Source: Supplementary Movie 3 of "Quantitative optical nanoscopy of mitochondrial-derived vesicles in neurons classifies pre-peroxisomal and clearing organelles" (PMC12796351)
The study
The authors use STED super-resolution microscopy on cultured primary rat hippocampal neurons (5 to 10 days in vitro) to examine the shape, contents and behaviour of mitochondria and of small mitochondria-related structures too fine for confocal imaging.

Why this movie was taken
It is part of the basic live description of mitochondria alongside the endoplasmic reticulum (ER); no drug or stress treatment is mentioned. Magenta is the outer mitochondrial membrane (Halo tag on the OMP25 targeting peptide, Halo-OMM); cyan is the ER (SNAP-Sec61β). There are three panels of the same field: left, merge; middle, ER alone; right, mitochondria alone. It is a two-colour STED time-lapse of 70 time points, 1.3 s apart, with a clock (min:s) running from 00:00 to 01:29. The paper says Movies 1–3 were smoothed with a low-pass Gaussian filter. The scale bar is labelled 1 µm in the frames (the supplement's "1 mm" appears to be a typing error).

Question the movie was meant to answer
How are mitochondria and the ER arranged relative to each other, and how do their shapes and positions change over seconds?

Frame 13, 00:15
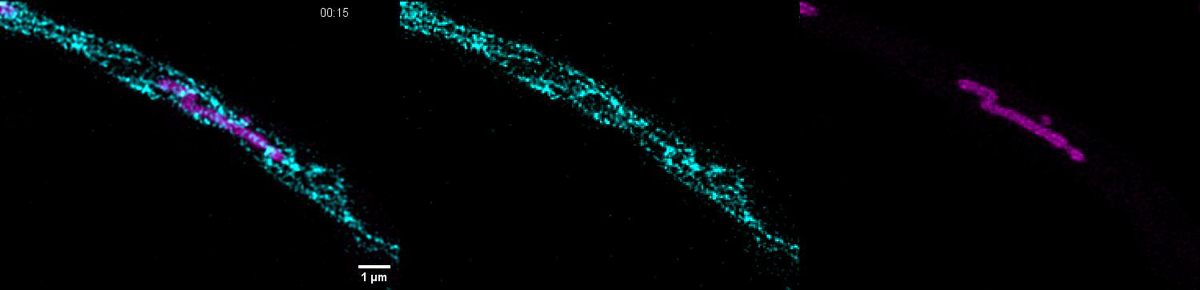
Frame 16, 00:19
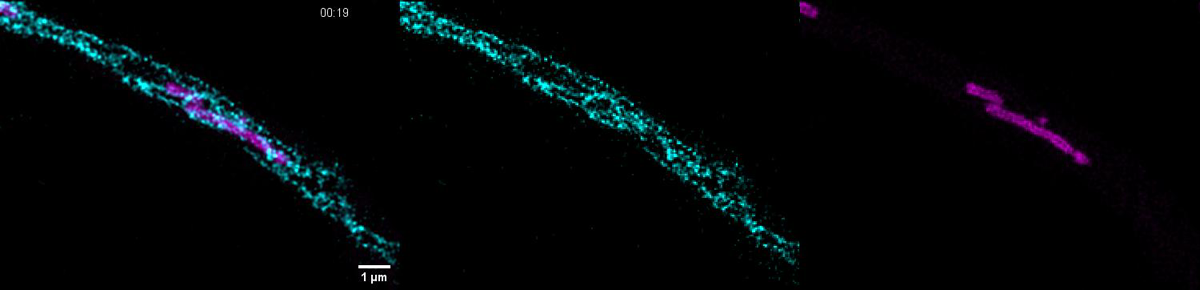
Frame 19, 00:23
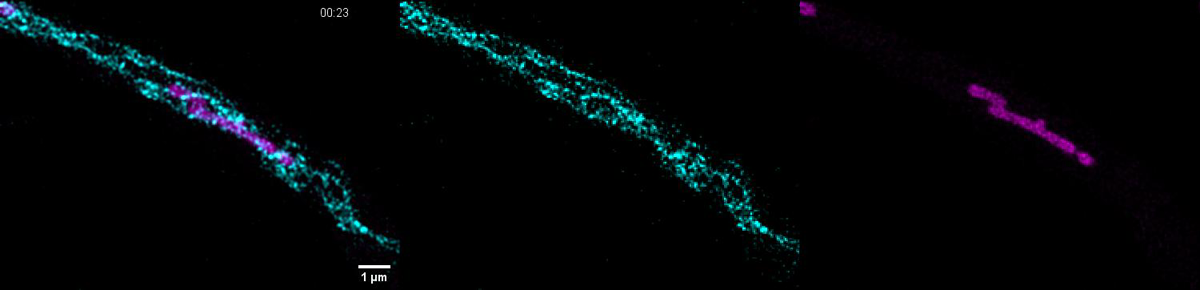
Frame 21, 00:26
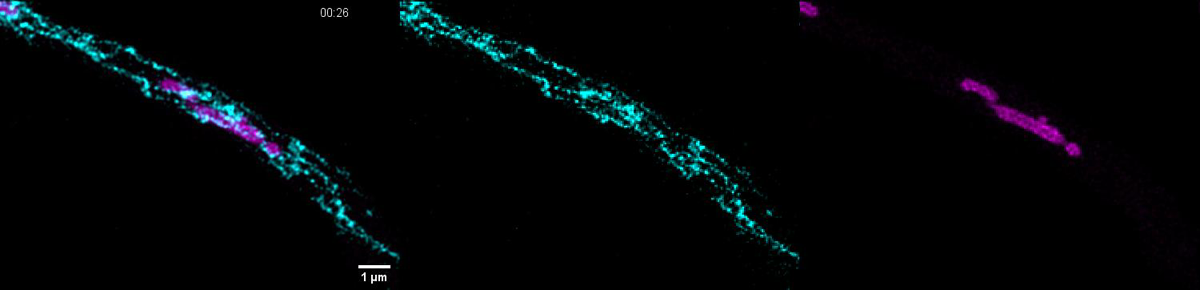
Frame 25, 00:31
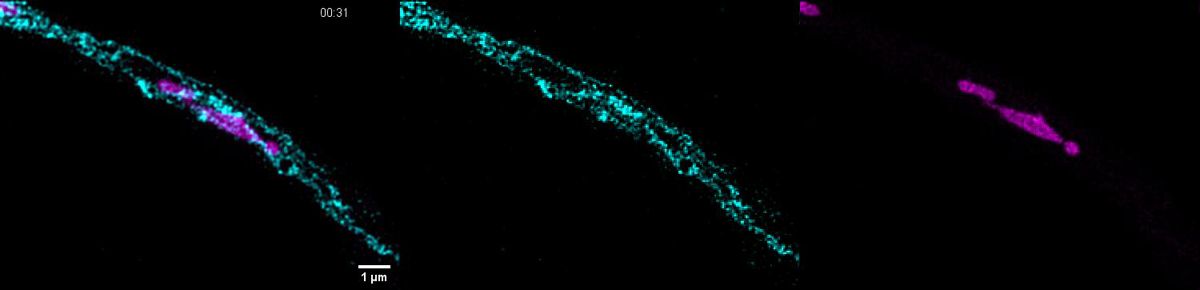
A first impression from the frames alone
A small outer-membrane body keeps its place in the neurite while its mitochondrion slides past and recoils. Seen: a body about 0.3 µm across appears beside the flank at 00:15. It holds position to within about 0.1 µm from 00:16 to 00:19, and stays within about 0.05 µm during the recoil, while the mitochondrion's far end moves about 0.55 µm. It then persists as a bump for over a minute without leaving. Known: a rigid bud should move with its parent, while a vesicle tethered to ER or cytoskeleton need not. Inference: it has its own anchor, either as a separated vesicle held against the parent or as a bud whose base can slide in the fluid outer membrane. A derived vesicle anchored before it leaves would be an unusual intermediate; the usual picture is release followed by transport.

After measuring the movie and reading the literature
Mitochondrial bud stays put while its mitochondrion slides
In one event in one nerve cell, a tiny body beside a mitochondrion stayed in place while the mitochondrion moved about 0.35-0.4 µm past it and later sat 0.3-0.5 µm further back; what held the body was not tested.

The cause was not tested: the movie has no microtubule or matrix label and no bleaching, and the one available test of an ER tether was negative (body at the 59th percentile of flank ER). What follows rests on one body in one movie.

A small outer-membrane body appears beside a neuronal mitochondrion at 00:15 and stays for the remaining 74 s. In frames 13-20 the mitochondrion advances as a unit: two ends, kink and far neck move at 35-44 nm/s. The body moves at -6±3 nm/s with 30 nm scatter. Across frames 20/21 the far end lies 0.52 µm and the near end 0.32 µm further back; the body shifts 0.006 µm. Over the whole period its measured range is about 0.18 µm. Drift does not explain this, and the site was empty before frame 13.

Did the parent slide, or stretch about a pinned point? The share of membrane signal beyond the body rises from about 0.37 to 0.43 and falls again with the length share, and the trailing part does not thicken. That favours sliding. But from frame 12 the leading density falls 9%, proportions later return to their start, and in frames 28-37 the share changes more than length, so membrane signal can redistribute by itself. Sliding is likelier, not proven.

Two corrections. A flank swelling in frames 1-12 may be the precursor and also lagged the parent, but the body appears 0.4-0.5 µm away in one frame. The backward displacement coincides with a discontinuity: the ER decorrelates even far from this mitochondrion, so a gap or refocus is likely and its speed is unknown.

Whether the body is a bud or a vesicle is open: it is a separate peak in 11 of 58 frames and a bump otherwise. Crowding with a slippery contact explains it as well as an anchor does.

None of five other movies can test holding during a slide. In Movie 4 an outer-membrane-only body moves about 0.9 µm along a nearly still parent: this supports uncoupling and speaks against a general fixed anchor.

The source paper prints the first seconds as accumulation, protrusion and pinching (Supp. Fig. 1n). It does not report the fixed position, the re-merging or the failure to depart; later frames leave completed release unproven. The nearest other paper opened concerns force-drawn tip tubules (PMC10998583). Ten queries found no match.

New, if it repeats: one outer-membrane body uncoupled from its parent's movement.

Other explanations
1. Elastic stretch about a pinned material point (about 20%). For: proportions restored after f21; 9% leading density loss from f12. Against: trailing part does not thicken and all landmarks advance at similar speed. Needs a matrix marker; not testable here.
2. Pre-existing unrelated OMM body entering focus (about 12%). For: sudden appearance 0.4-0.5 µm from the presumed precursor; possible refocusing elsewhere in the movie. Against: empty site before f13, the swelling goes at the same moment, f12/13 shows no discontinuity (OMM correlation 0.94).
3. No specific anchor: wedged or slowed by drag with a slippery contact (about 40%; overlaps the best explanation). For: merges and separates repeatedly; Movie 4 body is mobile. Not excluded by anything measured.
4. ER tether (15-20%). For: flank ER edge lies within about -2 to +4 px of the body from f21; the paper's profile #8 places ER at the budding site. Against: no ER enrichment, edge unsteady during the slide.
5. Drift or registration artefact (under 5%): relative motion of body and parent survives rigid registration.

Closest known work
Nearest opened: PMC12796351 (source). Same event, reported as budding at an ER contact; what is left as new is the body's position relative to its moving parent and its persistence, in one event.
PMC10998583 (opened by keyword): tensile force draws OMM tubules that divide with ER and DRP1 or retract, giving matrix-excluded vesicles. Same: OMM mechanically separable, tubules retract. Differs: tip tubules in COS-7, not a still flank body beside a sliding parent.
PMC4713473 (opened by keyword; only the abstract passage seen): plant OMM protrusions and vesicles. Differs: no sliding or anchoring in that passage.
PMC11318672, PMC5888202, PMC4930613 (not opened, search abstracts): ER hitchhiking of mitochondria, MIRO1 on peroxisomes, syntaphilin anchoring; leads for a holder, not tests.

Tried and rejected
Whole-field drift: rejected. Fixed hot pixel or in-focus pre-existing object: rejected, empty site f1-12. ER enrichment at the body: tested, negative. Pure stretch: disfavoured, not excluded; the signal-share test is weakened by f28-37. Recoil as a 1.3 s snap: rejected as unsafe. Recurrence of a fixed body: not found; Movie 4's body moves. First tracker failed in flush frames (f4, f12, f66) and was replaced. Movie 2 segmentation merged body and parent, so it was judged by eye. No further test could be run within the call limit.

